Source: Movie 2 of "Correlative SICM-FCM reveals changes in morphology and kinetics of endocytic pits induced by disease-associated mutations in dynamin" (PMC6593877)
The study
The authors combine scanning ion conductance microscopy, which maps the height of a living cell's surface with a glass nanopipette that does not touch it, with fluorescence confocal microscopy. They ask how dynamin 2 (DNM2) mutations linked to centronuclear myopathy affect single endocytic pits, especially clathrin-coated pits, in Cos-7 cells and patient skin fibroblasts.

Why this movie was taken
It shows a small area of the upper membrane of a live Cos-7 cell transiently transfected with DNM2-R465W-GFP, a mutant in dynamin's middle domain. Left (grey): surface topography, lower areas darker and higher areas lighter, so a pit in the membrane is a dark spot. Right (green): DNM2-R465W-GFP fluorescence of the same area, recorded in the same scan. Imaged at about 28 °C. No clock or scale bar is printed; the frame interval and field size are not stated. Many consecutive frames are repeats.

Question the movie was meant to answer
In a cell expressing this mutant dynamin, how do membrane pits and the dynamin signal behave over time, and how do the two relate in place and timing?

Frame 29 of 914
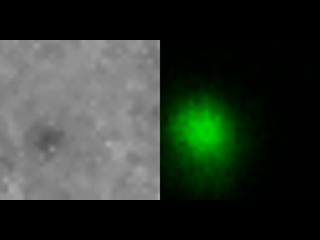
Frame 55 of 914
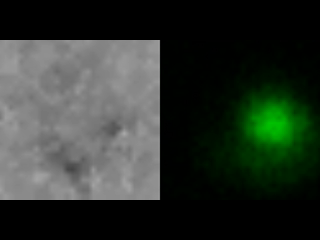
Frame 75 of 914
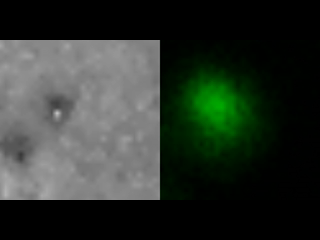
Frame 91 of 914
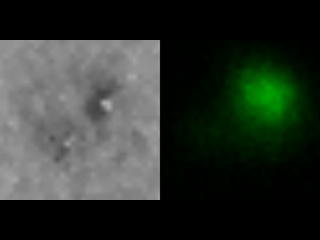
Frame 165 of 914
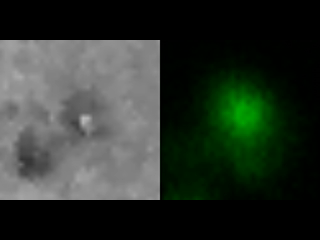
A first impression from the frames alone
The pit loses its structure: a compact pit widens, splits into several openings and re-forms, without a lasting closure. Seen: a compact pit (29) widens and deepens (235-343), splits into two openings (459), then becomes several shallow dips or an arc (529-729). It nearly flattens at 677 and returns, ending as the broadest depression of the movie (911). A normal coated pit has one mouth that shuts once, so the mutant site seems to lose its shape control rather than simply pausing at the neck. Inference: unusually stable mutant oligomers may hold a coat that cannot mature into a necked pit. Successive pits at a hotspot, or a flat clathrin plaque, remain possible.

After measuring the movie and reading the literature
Mutant-dynamin pits widen and break up, as published
In one cell making a muscle-disease form of dynamin, two neighbouring membrane pits deepen, widen over tens of minutes and merge into an irregular shallow area with no closure seen, which the paper itself reports from this same movie.

When a normal clathrin-coated pit matures, dynamin gathers at its neck and the mouth shuts abruptly. This movie shows one site in one Cos-7 cell expressing the muscle-disease mutant R465W. The first reader proposed that a compact pit widens, splits, nearly flattens and re-forms.

What went against it comes first. There are two pits from the start, about 0.6 µm apart, so one pit did not split into two. The flattening at 677 lies within the scatter of neighbouring scans. The final broad state follows a field shift and coincides with a second green patch and a jump in green. In the two other mutant movies whose legends claim widening, my aligned half-depth area shows none (0 of 2). The cause and the stable-oligomer mechanism cannot be tested here, and there is no clathrin marker.

What holds is widening, in 2 of 2 pits. Half-depth area rises from 908 to 2144 pixels in the upper and from 838 to 2071 in the lower between frames 33-55 and 459-511. Total depressed area rises about fivefold while depth peaks and falls, at four thresholds. Late structure is reproducible: odd and even scans agree (r 0.89-0.98), with three to four minima or an arc at 515-741. In the wild-type movie, 2 of 2 pits deepen and largely vanish within nine scans.

The source paper already reports this. The movie legend is 'nucleation, widening and disintegration'. Fig. 2D prints these scans and Fig. 2E plots their profiles, the last with several dips. The text describes two adjacent pits that fuse, calls them abortive and suggests conversion to flat lattices. Its remark that such pits stay round does not match this example. Its electron microscopy finds fewer internalised pits in R465W fibroblasts but no excess of flat ones, which does not help the lattice reading. Plaques are also reported absent from upper surfaces. Re-opening at nearly the same place is known in Cos-7, so overlapping pits at a hotspot remain possible.

The one residual lead is that the lower pit, with much less mutant signal, widens as much as its bright neighbour. That signal is still above comparable background positions, so the pit is not free of mutant, and this is a single site. The finding is ordinary with respect to the paper and should score low.

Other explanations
1. Pit cluster or hotspot with successive pits overlapping in time (about 35%, compatible with the above). For: new minima appear in block averages; re-opening within 13-113 nm is known in Cos-7. Against: no full closure seen, though 13.7 s scans could miss short ones.
2. Flat clathrin lattice or plaque (about 25% as the late state; authors' suggestion). For: long-lived, broad, shallow. Against: upper surface, where plaques are reported absent; in Fig. 4D flat-stage pits are not increased in R465W fibroblasts (about 0.013 vs 0.015 per µm, read off the plot); no clathrin image.
3. Scan artefact, drift, tip change or repeated scanning for an hour (about 15% for the main trend). For: field jumps at 33, 79, 869; display jump at 909; raw depths of the two pits move together (r 0.57). Against: split-half r 0.89-0.98; detrended depths hardly correlate (r 0.16); high-frequency noise stays 2.25-2.93.
4. A large over-expression aggregate under the membrane (about 20%). For: bright spot before a clear pit; transient transfection. Against: the second pit behaves alike with less green.

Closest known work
Nearest: PMC6593877 (opened; source). Same movie, same widening and break-up; it reads fusion of two pits where the first reader read splitting. Left as new: only the arc-beside-the-spot detail and the parallel widening of the weakly labelled pit, at one site.
PMC5953504 (opened in passages): HS-AFM in Cos-7, two-step closing and re-opening in more than 10% of events. Same: repeated opening at a site. Differs: closure first, seconds to tens of seconds, no CNM mutant in passages read.
PMC5511353 (opened in passages): flat lattices as hubs for pits; Dynasore gives pit clusters and fewer plaques. Differs: HeLa, drug, fixed imaging.
PMC2731173 (opened in passages): plaques only on the adherent surface, hotspots mainly there; bears against the plaque reading.
PMC3214065 (search hit only, not opened).

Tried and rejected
Single-scan opening counts: threshold-dependent (means 1.1-3.1), replaced by block averages. Fixed-threshold area across movies: display scales differ, replaced by aligned half-depth area. The 677 flattening: inside the scatter. Whole-image scale change: not favoured (detrended r 0.16). My earlier statement that the pits widen alike rested on depth only; separate areas now measured. Searches 30 and 31 found no closer live-topography case.

